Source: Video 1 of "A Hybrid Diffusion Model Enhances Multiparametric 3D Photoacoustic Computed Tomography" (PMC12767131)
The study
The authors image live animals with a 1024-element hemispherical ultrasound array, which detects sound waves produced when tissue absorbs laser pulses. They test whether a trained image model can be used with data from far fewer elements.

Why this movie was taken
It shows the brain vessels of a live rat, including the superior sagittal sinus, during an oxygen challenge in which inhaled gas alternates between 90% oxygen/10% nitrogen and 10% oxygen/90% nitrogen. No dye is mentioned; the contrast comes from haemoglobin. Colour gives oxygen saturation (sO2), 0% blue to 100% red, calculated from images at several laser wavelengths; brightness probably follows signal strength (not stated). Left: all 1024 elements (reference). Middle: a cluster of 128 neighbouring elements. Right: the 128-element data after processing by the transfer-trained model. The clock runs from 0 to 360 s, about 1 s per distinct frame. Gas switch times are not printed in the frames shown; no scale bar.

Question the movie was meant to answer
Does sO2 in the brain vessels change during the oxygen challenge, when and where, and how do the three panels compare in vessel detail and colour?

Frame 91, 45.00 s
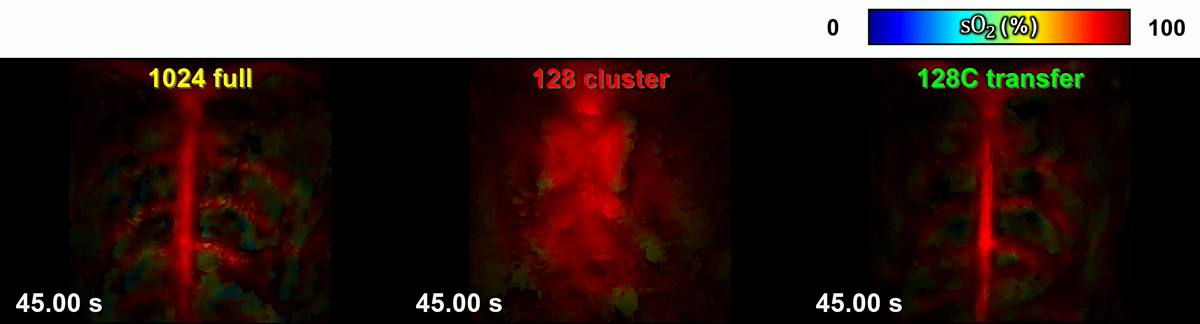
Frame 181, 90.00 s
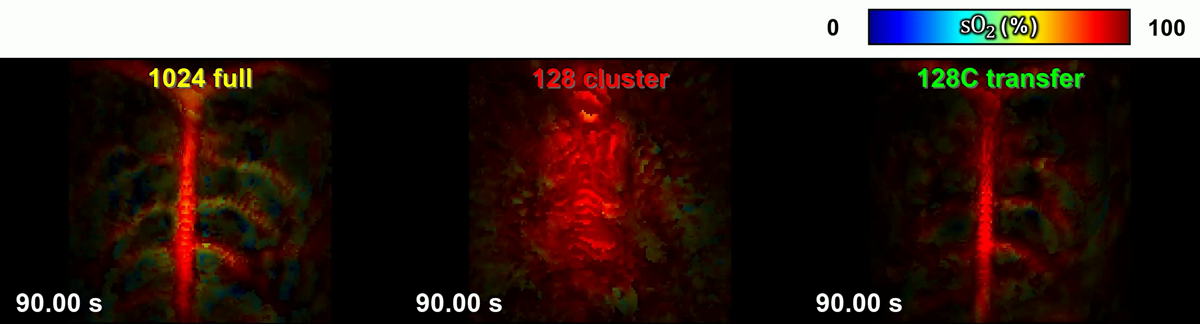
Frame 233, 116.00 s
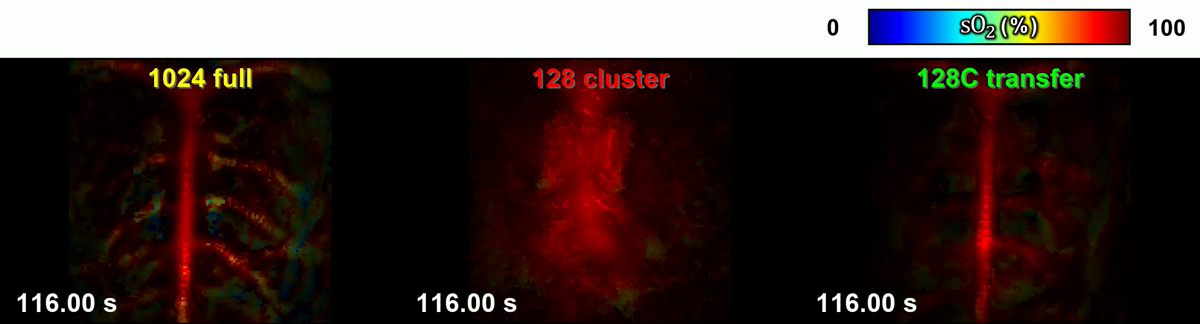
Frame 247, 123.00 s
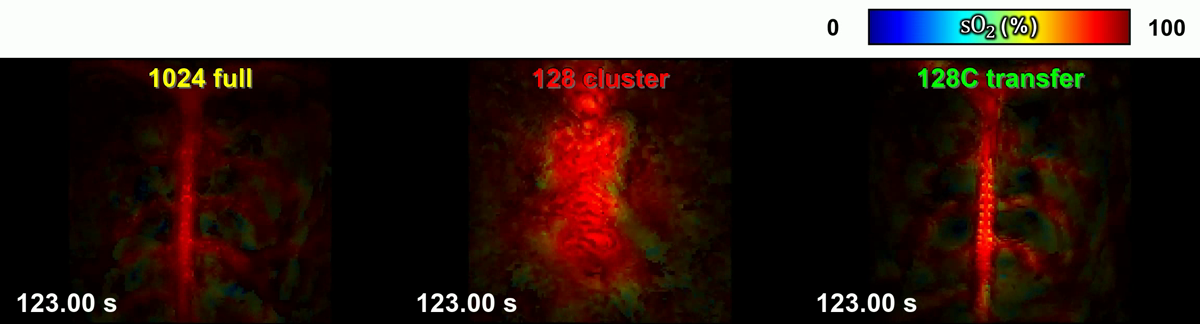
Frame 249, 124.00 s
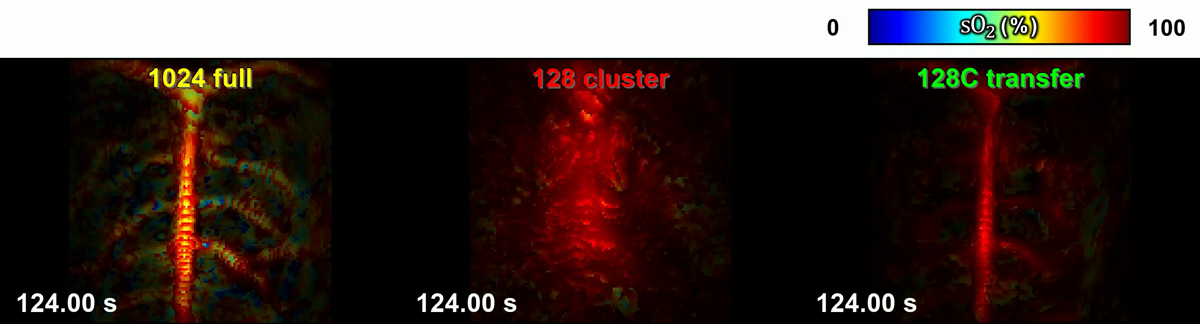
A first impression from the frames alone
Two repeatable kinds of one-second disturbance, with error direction depending on the animal's oxygen state. Seen: in one kind (72, 124, 281, 285, 323 s) the reference turns striped and falls toward middle values while the model's sinus stays fairly steady. In the other (30, 123, 298, 318 s) the reference is smooth and near the ceiling while the cluster ripples and the model beads. In hypoxia the same split seems to return mirrored: the reference jumps up toward the middle at 195 s, but drops smoothly to the floor at 185 s while the model stripes. Cluster ripples within a kind look similar across minutes (72, 90, 133, 285 s). Inference: the head probably returns to a few repeatable positions between wavelengths, such as two phases of a breath. A simple gain error at one wavelength should push sO2 the same way in both oxygen states, so pull-to-middle versus push-to-extreme needs another explanation, perhaps blurring or phase cancellation. Smooth reference frames are therefore not automatically the good ones.

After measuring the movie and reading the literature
Motion-like errors make brain oxygen colours flicker
One-second colour flashes in a rat-brain oxygen movie are mostly two opposite signs of one repeating measurement error, probably movement between laser pulses, and their apparent reversal in low oxygen needs nothing more than oxygen values being capped at 0% and 100%.

Two tests that would settle the cause could not be run: displacement in single-wavelength volumes, and a breathing log. What follows is one rat, one recording, read from colours.

Venous sO2 cannot fall 20-30 points for one second and return, so the flashes were always likely to be error. They are real in the pixels. The full-array sinus reads 78-83% and striped at 72, 124, 281, 285 and 323 s, and smooth near 100% at 30, 123, 298 and 318 s. They are common: 40 of 205 hyperoxic seconds match the striped pattern, while in the 256-cluster 62 of 205 match it only weakly in either sign.

The two kinds are mostly one pattern with two signs: mean patterns correlate -0.87 and -0.82 in the clusters, though only -0.51 in the full panel. The sign matches the direction of the full-array error in 72 of 78 deviations above 8 points, and in 41 of 47 outside hyperoxia; six exceptions are 201, 221, 227, 233, 259 and 260 s. In hypoxia only 7 of 17 drops match strongly.

Is the error mirrored by oxygen state? The sign count cannot say, because a mirrored error would give the same link. The better evidence is that five seconds cross 50% clearly (157 s 58->37, 165 s 44->68, 220 s 22->61, 230 s 21->57, 263 s 70->39), and at mid sO2 only 10 of 18 deviations head toward 50%. Simple blurring toward the middle should not do that. A toy calculation with a rippled gain error at one wavelength and capped sO2 gives striped dips or a smooth ceiling at 95%, and striped rises or a flattened floor at 25%. So the first reader's argument against a simple signed error fails, while the warning that smooth frames need not be good survives.

The probable cause is a shift between pulses of different wavelength; stripe spacing near 0.4 mm fits half an acoustic wavelength. This is inference. Full and 256-cluster errors oppose in 70 of 78 seconds, possibly because the full image needs four pulses, but the 128-cluster does not oppose, which weakens that idea. At 233 and 252 s all panels fall together, unexplained. Breathing rhythm mostly failed its test, and an electronic slip remains possible.

Passages found in the paper do not mention it, and Figure 5a is nearly flat near 0.78 in hyperoxia. Fig. S10 could not be opened. The group's 2022 paper already admits motion artefact in the four-pulse reference, and motion between wavelengths is a known sO2 error. A known kind of artefact.

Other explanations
State-dependent error (same displacement mirrored by oxygen state), about 10%. For: an exactly mirrored error would give the same link between pattern sign and direction, so the 72/78 count does NOT exclude it; which physical shift occurred is invisible without raw volumes. Against: simple blurring toward the middle should not cross 50%, yet 5 seconds do; 10/18 mid-range deviations go toward 50%; a plain signed error suffices.

Electronic or acquisition timing slip rather than animal movement, about 12%. For: fixed, repeatable stripes. Nothing in the movies excludes it.

Laser-energy fluctuation alone, about 7%. For: right signs. Against: images are normalised to laser power, and it should move all panels together without stripes; full and 256-cluster oppose in 70/78. It remains possible for the common-mode seconds (233, 252 s).

Real one-second sO2 change, <1%: 20-30 point swings, opposite in two reconstructions of one recording.

Compression or splicing, <1%: frames differ each second and events occur in two separately encoded movies.

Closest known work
NEAREST: PMC9811490 (opened), same group, array type and oxygen challenge. States that the full-view reference has inherent motion artefact because 1024 elements need four laser pulses; says respiration artefacts are removed in post-processing; cluster images are extracted from full-view data; brain data used fast tuning of 750/850 nm with negatives removed. Same: motion corrupts the multiplexed reference. Differs: said of heartbeat artefacts, without the signed sO2 error, repeating stripes or full/cluster opposition.
PMC9775698 (opened): motion between wavelengths degrades unmixing and sO2; handheld, human wrist.
PMC12796235 (opened): sequential-wavelength motion corrupts spectra; notes frame rejection and motion clustering in preclinical work.
PMC5974565 (search opening only): breathing detected from tomographic frames.
LEFT AS NEW: only the description in this one recording of one signed pattern and of full versus 256-cluster opposition (70/78 seconds).

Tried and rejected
Hue-only sO2 saturates near 89% and hides ceiling events; dark-end brightness was added. Two runs failed (memory; syntax). Pull to the middle as a limit: rejected by 5 crossings. Using pattern sign to reject a mirrored mechanism: withdrawn, since both readings predict the same sign link. Breathing rhythm: mostly not significant; runs of alternate seconds (49-57, 79-89, 293-297 s) only suggest aliasing. Errors larger or smaller at mid sO2: no clear trend (full SD 7-13 across ranges). Opening Fig. S10: refused.

